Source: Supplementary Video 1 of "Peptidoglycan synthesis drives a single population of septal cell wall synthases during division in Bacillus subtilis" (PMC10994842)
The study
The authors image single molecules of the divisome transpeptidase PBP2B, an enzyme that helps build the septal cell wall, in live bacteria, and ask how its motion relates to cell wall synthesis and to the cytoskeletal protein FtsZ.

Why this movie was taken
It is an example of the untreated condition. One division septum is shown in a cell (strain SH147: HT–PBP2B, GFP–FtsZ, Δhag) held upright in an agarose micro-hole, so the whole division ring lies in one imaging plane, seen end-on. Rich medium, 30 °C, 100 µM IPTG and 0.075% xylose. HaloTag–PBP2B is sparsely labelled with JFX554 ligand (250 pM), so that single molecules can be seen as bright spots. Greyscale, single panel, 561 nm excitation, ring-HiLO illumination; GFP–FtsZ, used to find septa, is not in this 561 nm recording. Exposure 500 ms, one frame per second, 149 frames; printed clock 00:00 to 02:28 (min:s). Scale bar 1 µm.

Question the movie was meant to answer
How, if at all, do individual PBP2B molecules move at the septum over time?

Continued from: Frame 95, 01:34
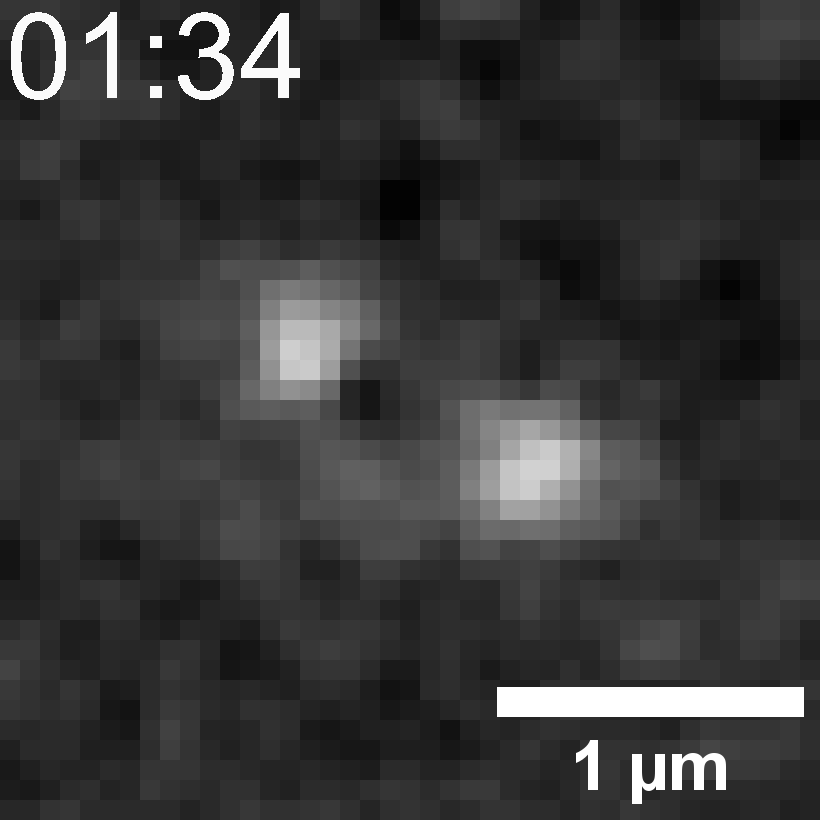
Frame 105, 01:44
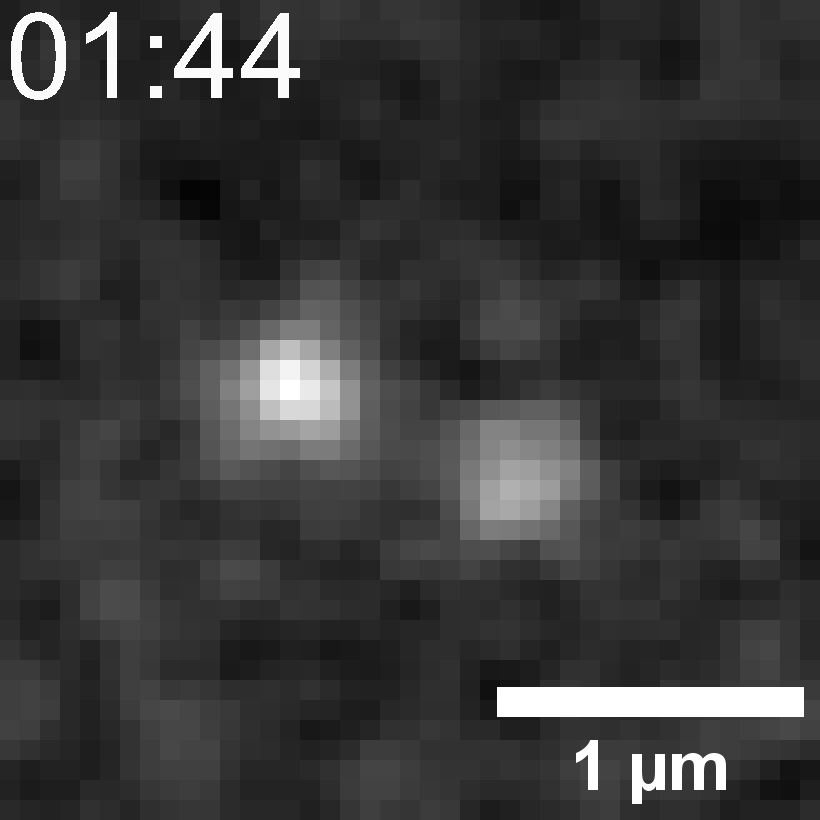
One PBP2B molecule makes another run along the septum after a pause, while its companion stays held. The molecule that is brighter at 01:44 remains within about a pixel of its place until 01:39, then advances in the same general direction through 01:44, covering about 140 nm in 5 s. That is about 28 nm/s for the run, but only about 15 nm/s over the whole interval. The companion wavers and ends about 50 nm away, so drift explains at most a minor part of the run.

The pause-then-run pattern again fits a processive PBP2B–FtsW complex whose strand insertion is interrupted. The brief faster phase matches a typical FtsZ treadmilling speed (median 27–28 nm/s in mature and constricting rings, PMC8079713), so a short FtsZ-coupled spell is possible. But the mover is elongated at 01:41, far more than travel during one exposure could produce, so its position and the run's speed are uncertain.

The companion dims at 01:44 without vanishing; fluorophore or focus fluctuation is likely, but loss of one of several labelled molecules is possible.

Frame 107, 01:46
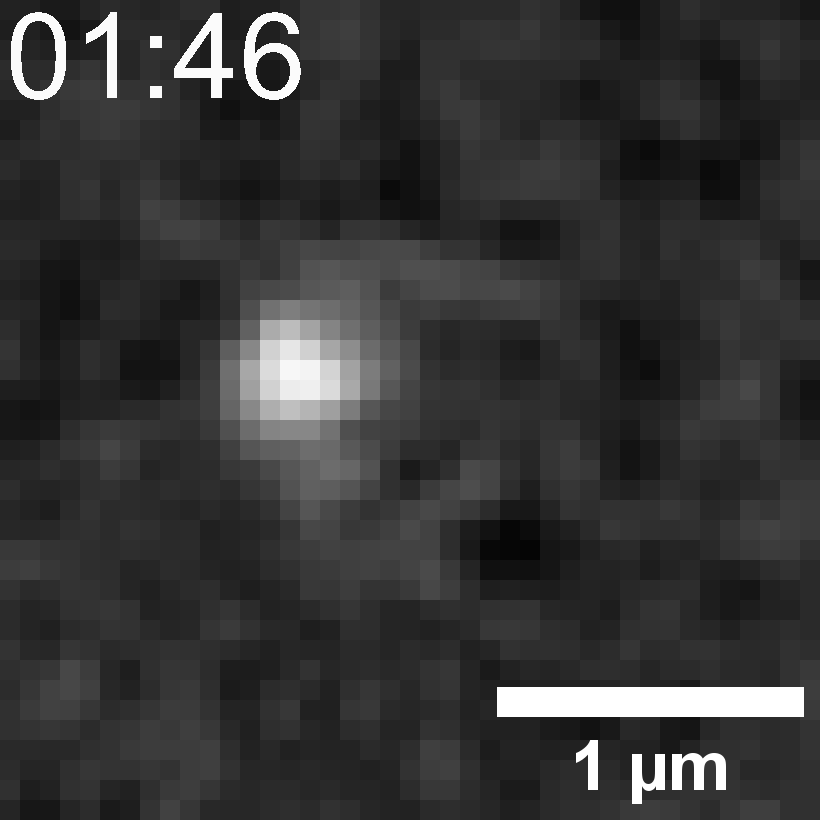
The long-held companion is no longer detected at its septal site: its signal falls to near background by 01:45 and has not returned at 01:46. A one-frame loss, after about 105 s of nearly continuous tracking, most simply fits bleaching of a single JFX554 dye, leaving the PBP2B still in place but dark. The dimming at 01:44 could then be bleaching partway through that exposure, which makes gradual loss of several labelled molecules less necessary. Release from the divisome complex, followed by fast membrane diffusion, would look similar; the faint arcs on either side of the remaining molecule might be such blurred PBP2B, but are near noise. A long dark state of the dye is also possible. Its bound lifetime is therefore only a minimum.

The other PBP2B molecule stays bright and within about a pixel of its place, so its latest run has not clearly continued. The companion's loss also removes the internal reference for cell drift.

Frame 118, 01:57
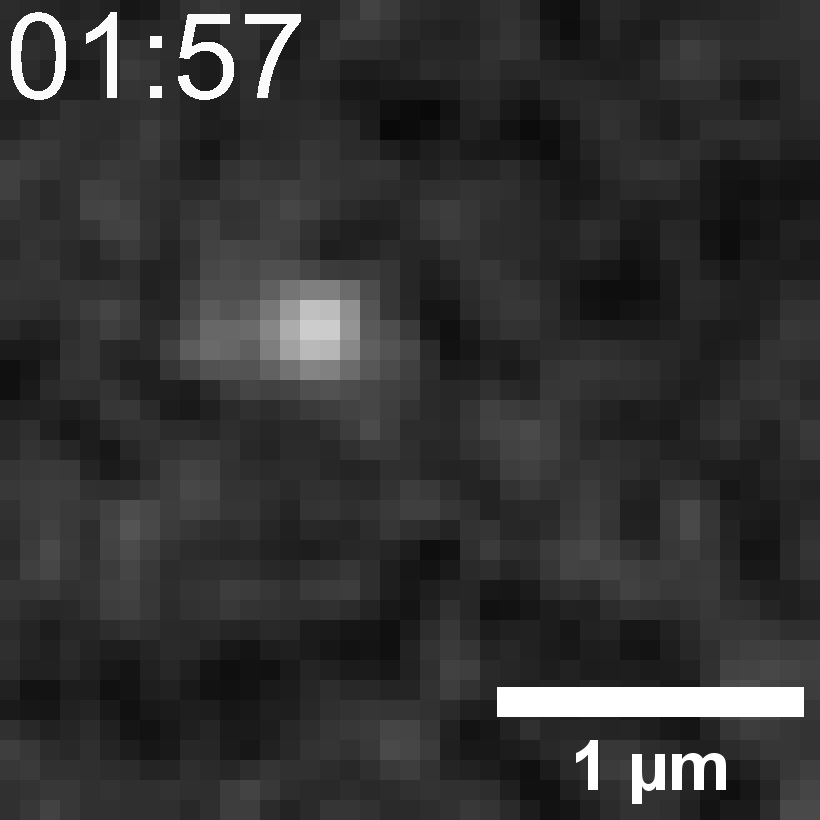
The remaining PBP2B molecule has turned round a second time and is going back along the path it had followed until 01:44. By 01:46 it had already slipped back by about a pixel, and it then moves about 100 nm by 01:52, roughly 17 nm/s. Its position scatters at 01:53–01:55 while its signal dims and spreads, and it ends about 150 nm from its 01:46 position at 01:57 (13–14 nm/s overall).

The enzyme again changed direction without leaving the septum. The pace fits a PBP2B–FtsW complex that starts a new strand in the opposite direction, with a switch between opposed FtsZ filaments still possible. Sideways drift of the cell would be unlikely to carry the molecule back along the same curve; rotation cannot be excluded now that the companion is gone.

The companion has not reappeared, which makes a brief dark state less likely and leaves bleaching or release. The survivor's partial recovery by 01:57 points to dye or focus fluctuation; changing faint extensions around it may be blurred PBP2B or noise.

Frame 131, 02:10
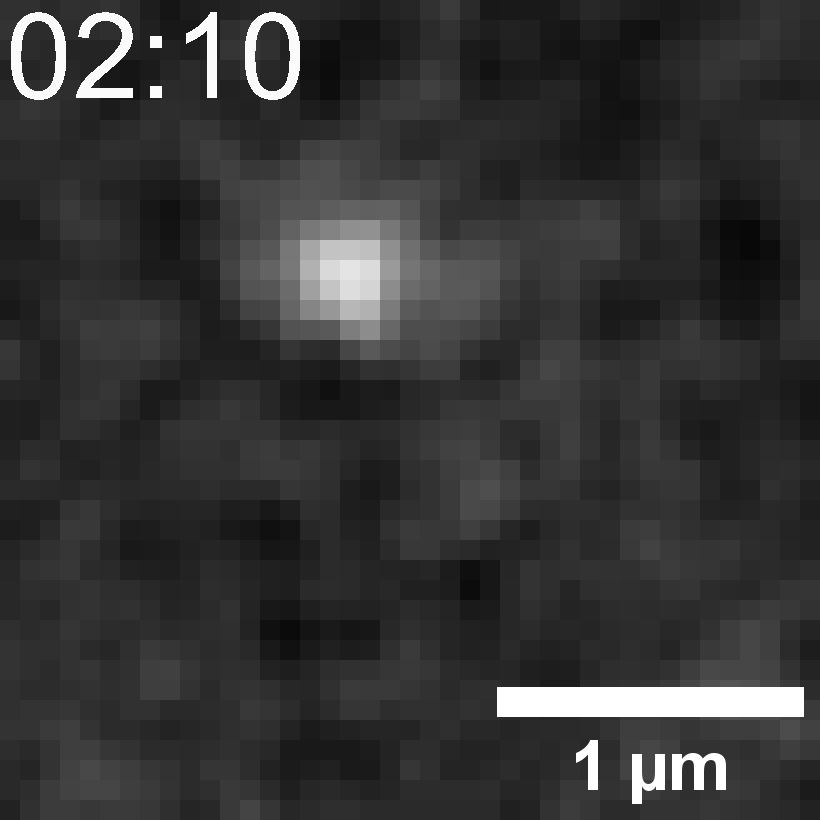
The remaining PBP2B molecule keeps going back along the septum in the direction it took up at 01:46. It covers about 230–240 nm in 13 s, or roughly 18 nm/s. It gains about 115 nm by 02:06 (13 nm/s), then a similar distance in only 4 s by 02:10, which brings it close to its position at 00:00. Its signal is stretched at 02:01 and spread at 02:04, so the early positions are uncertain, and a late shift of little more than a pixel may exaggerate its true speed.

The average again suits a PBP2B–FtsW complex inserting strands at a varying rate. The faster spell is within the range of FtsZ treadmilling, so FtsZ-coupled transport remains possible. The molecule follows nearly the same curve it came along, which argues against sideways cell drift; without a second molecule, rotation of the cell cannot be excluded.

The survivor dims at 01:59 and 02:04 but recovers each time, so its dye has not bleached; focus or dye fluctuation is likely. Its companion is still undetected after about 25 s, favouring bleaching or release over a brief dark state.

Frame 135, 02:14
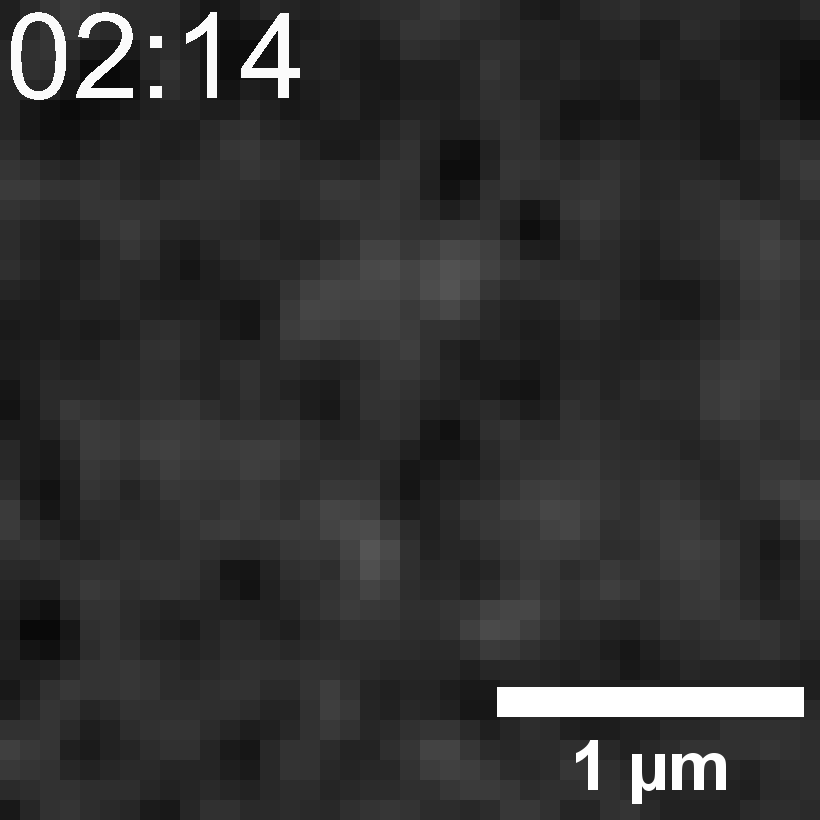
The last tracked PBP2B molecule drops out of view, so no bright, compact signal now marks the septum. Until 02:12 it stays on the septum and shifts another 60 nm or so in the direction it was already going, though two seconds are too short to judge its speed. Its signal is as strong as ever at 02:12, falls abruptly to a dim smear at 02:13 and is close to background at 02:14.

A sudden loss without prior fading most simply fits bleaching of a single JFX554 dye, perhaps partway through the 02:13 exposure, leaving the enzyme in place but dark. It also supports one labelled molecule rather than several. Release from the divisome complex into fast membrane diffusion would look similar, and the faint patch still there at 02:14 could be blurred PBP2B, but it is near noise. A dye dark state cannot yet be excluded.

Either way, about 132 s is only a minimum for how long this PBP2B stayed at the septum, and the loss does not show that synthesis stopped.

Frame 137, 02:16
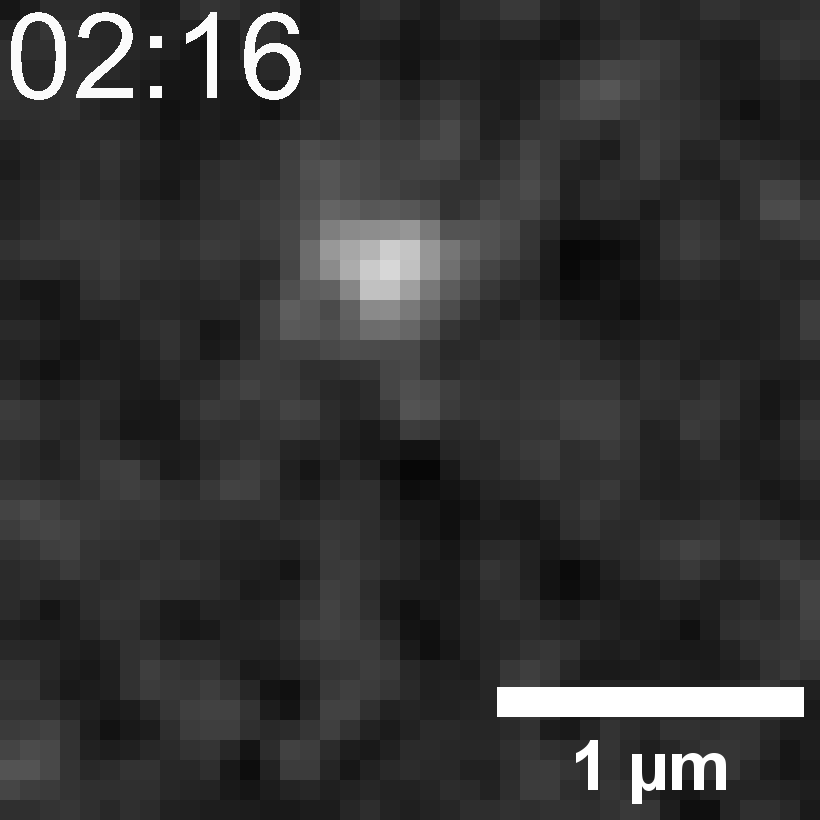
A bright PBP2B signal returns to the septum, probably because the same molecule stayed there with its JFX554 dye briefly dark. It reappears at 02:15 over the faint patch left at 02:14, somewhat spread, and is brighter and more compact at 02:16. Its centre differs by only about a pixel between those frames, so no new run can be claimed.

This corrects the 02:14 reading: if this is the same molecule, its dye had not bleached and the enzyme had not been released, and its minimum stay at the septum rises to about 136 s. A brief loss of focus could also explain the gap. A different labelled PBP2B captured from the diffusing membrane pool is possible, though with sparse labelling, arrival at nearly the same place within two seconds would be a coincidence.

The faint extensions around the signal change between frames, so they may be blurred, diffusing PBP2B or noise. The companion, undetected for about 30 s, remains better explained by bleaching or release.

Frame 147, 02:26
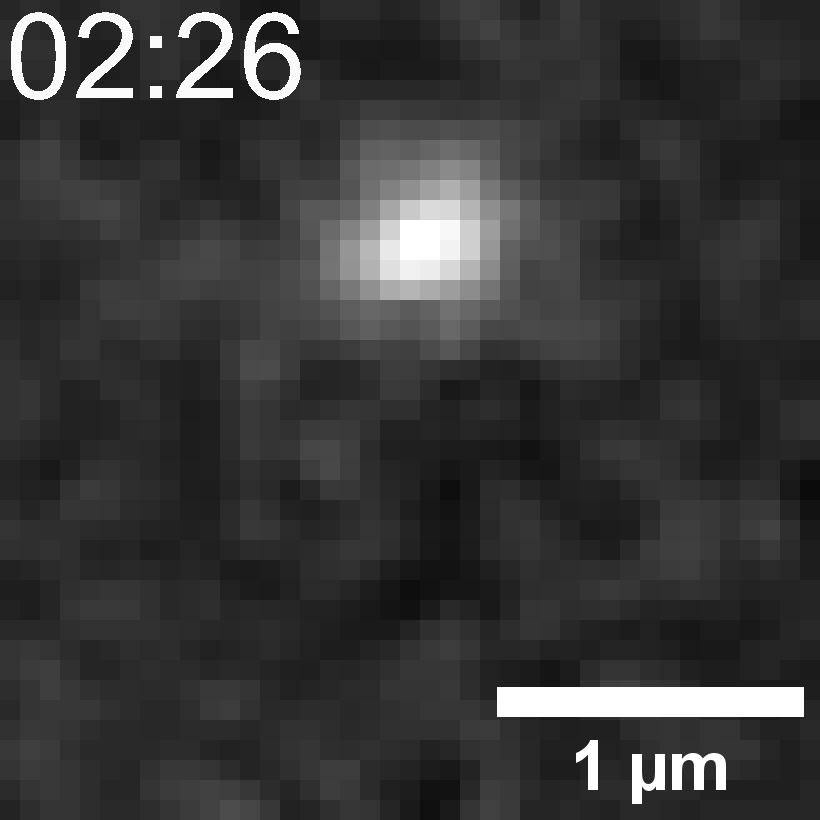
The PBP2B molecule that returned at 02:15 keeps travelling in the same direction as before it vanished, covering about 160 nm in 10 s (16–17 nm/s). Its progress is close to even, with no pause that stands out from the scatter in its position. The last step, after 02:24, rests on two seconds and a changing signal shape, so its size is uncertain.

The same heading and the same pace on both sides of the gap support the view that the same molecule came back from a brief dark state, still attached to its machinery. If so, its minimum stay is about 146 s. The pace again fits a PBP2B–FtsW complex inserting strands, though slow FtsZ coupling and rotation of the cell remain possible.

Its signal, dim and spread at 02:18, is brightest and somewhat broader at 02:26. Better focus or dye recovery could explain this; a second labelled PBP2B arriving nearby could also brighten it and shift its apparent centre. The companion remains undetected after about 40 s.

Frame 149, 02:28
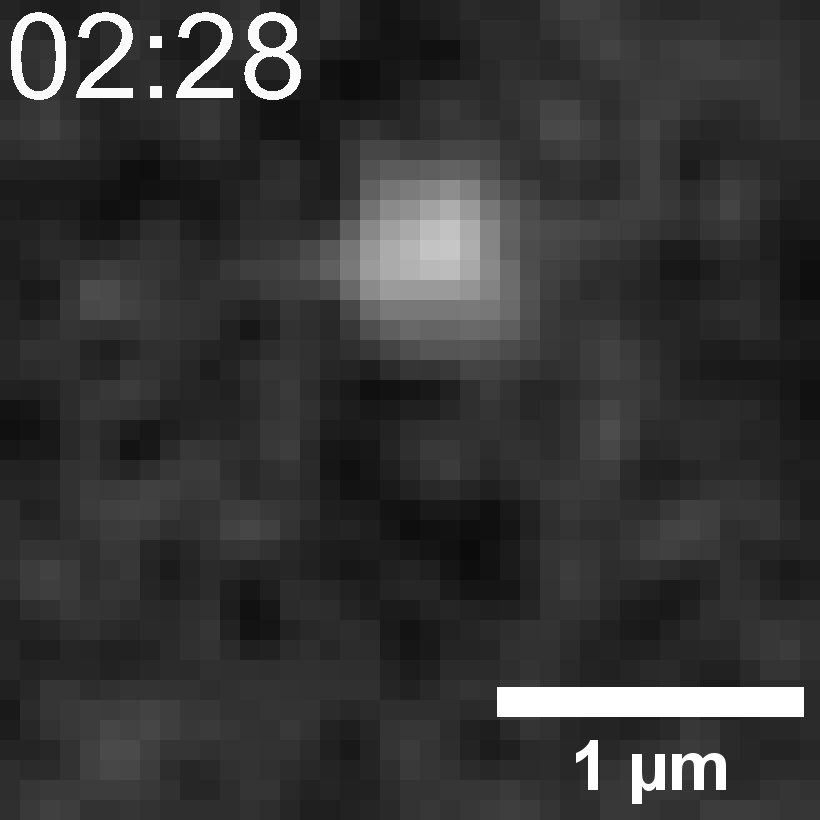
The remaining PBP2B molecule is still held at the septum as the recording ends, with no clear further travel in these two seconds. Its centre wavers by less than a camera pixel (about 50 nm), too little to tell whether its run goes on. Its signal falls from the 02:26 peak, is stretched at 02:27 and broader at 02:28. Dye or focus fluctuation explains this most simply, though a second labelled PBP2B passing briefly through remains possible.

If it is the same molecule throughout, it stayed at the septum for at least 148 s and changed direction twice without leaving it. Across the movie, this PBP2B neither stays fixed nor diffuses freely: it makes long directional runs, averaging about 12–17 nm/s and each lasting 25 s to a minute, while its companion mostly rests and shifts only about 100 nm at a time. This fits processive wall synthesis, but slow FtsZ coupling cannot be excluded without blocking each process separately.

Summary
In *B. subtilis*, FtsZ filaments help organise the divisome on the inner membrane face, while membrane-anchored PBP2B crosslinks new septal peptidoglycan, probably alongside its partner FtsW. Two HaloTag–PBP2B molecules begin about 0.9 µm apart at one septum (00:00), and all their positions fall on one circle about 0.9 µm across, as expected for a division ring seen end-on. One molecule travels about 450 nm along this ring at 17 nm/s, stalls from about 00:25, turns round by 00:42–00:47, and goes back past its start, covering about 900 nm at 12–13 nm/s. At 01:44–01:46 it turns again and retraces its path at about 16 nm/s until the end, ending about 290 nm beyond its starting point. It vanishes briefly at 02:13–02:14 and returns at 02:15 with the same heading, so it is probably one molecule with a blinking dye. Its companion mostly rests, shifts about 110 nm at 00:34–00:44, moves back around 01:09–01:17 and disappears at 01:45, probably by bleaching or release.

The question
Individual PBP2B molecules can move processively around the septum, slowly and in either direction: one does so here for over two minutes, with two reversals, while its neighbour is mostly held. The distance travelled grows almost in proportion to time within each run, unlike free or confined diffusion. The gap also closes to about 0.65 µm by 00:42 and reopens by 01:17, which drift or rotation of the cell cannot produce. After 01:45 rotation is less well excluded, but the molecule still follows the same ring. This untreated example cannot name the driver. The pace is slower than typical FtsZ treadmilling (median 27–28 nm/s, PMC8079713) and close to that of *S. aureus* septal synthases, whose motion depends on wall synthesis (15–16 nm/s, PMC10994846). In one companion recording with penicillin G, a septal molecule stayed within tens of nanometres for 90 s; in one with PC190723, which arrests treadmilling, a molecule still moved about 0.5 µm in 73 s. Both point toward wall synthesis, but they are single examples.

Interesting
1. The traveller reverses twice without leaving the septum and passes the same place at 00:00, about 01:13 and 02:10. PBP2B might finish one strand and start another in the opposite direction, or switch between opposed FtsZ filaments. The reversals are fairly certain, their cause unknown. Many tracks unwrapped around the ring, with FtsZ and synthesis inhibited separately, could test whether turns depend on either.

2. Neighbouring molecules move on different schedules: one travels for most of the movie, the other only in short episodes. Local substrate, obstacles or complex activity could differ. I am fairly sure of this difference, but pauses of a few seconds are mostly within localisation error. Varying lipid II supply and measuring run and rest times, with fixed fiducials, would help.

3. Faint, transient arcs on the ring (00:04, 00:42, 01:34) might be diffusing PBP2B exchanging with bound molecules. They slightly exceed similar arcs away from the ring, but averaged over the movie the empty parts of the ring are hardly brighter than background, so confidence is low. Millisecond exposures and unlabelled-cell controls could reveal a diffusing pool.

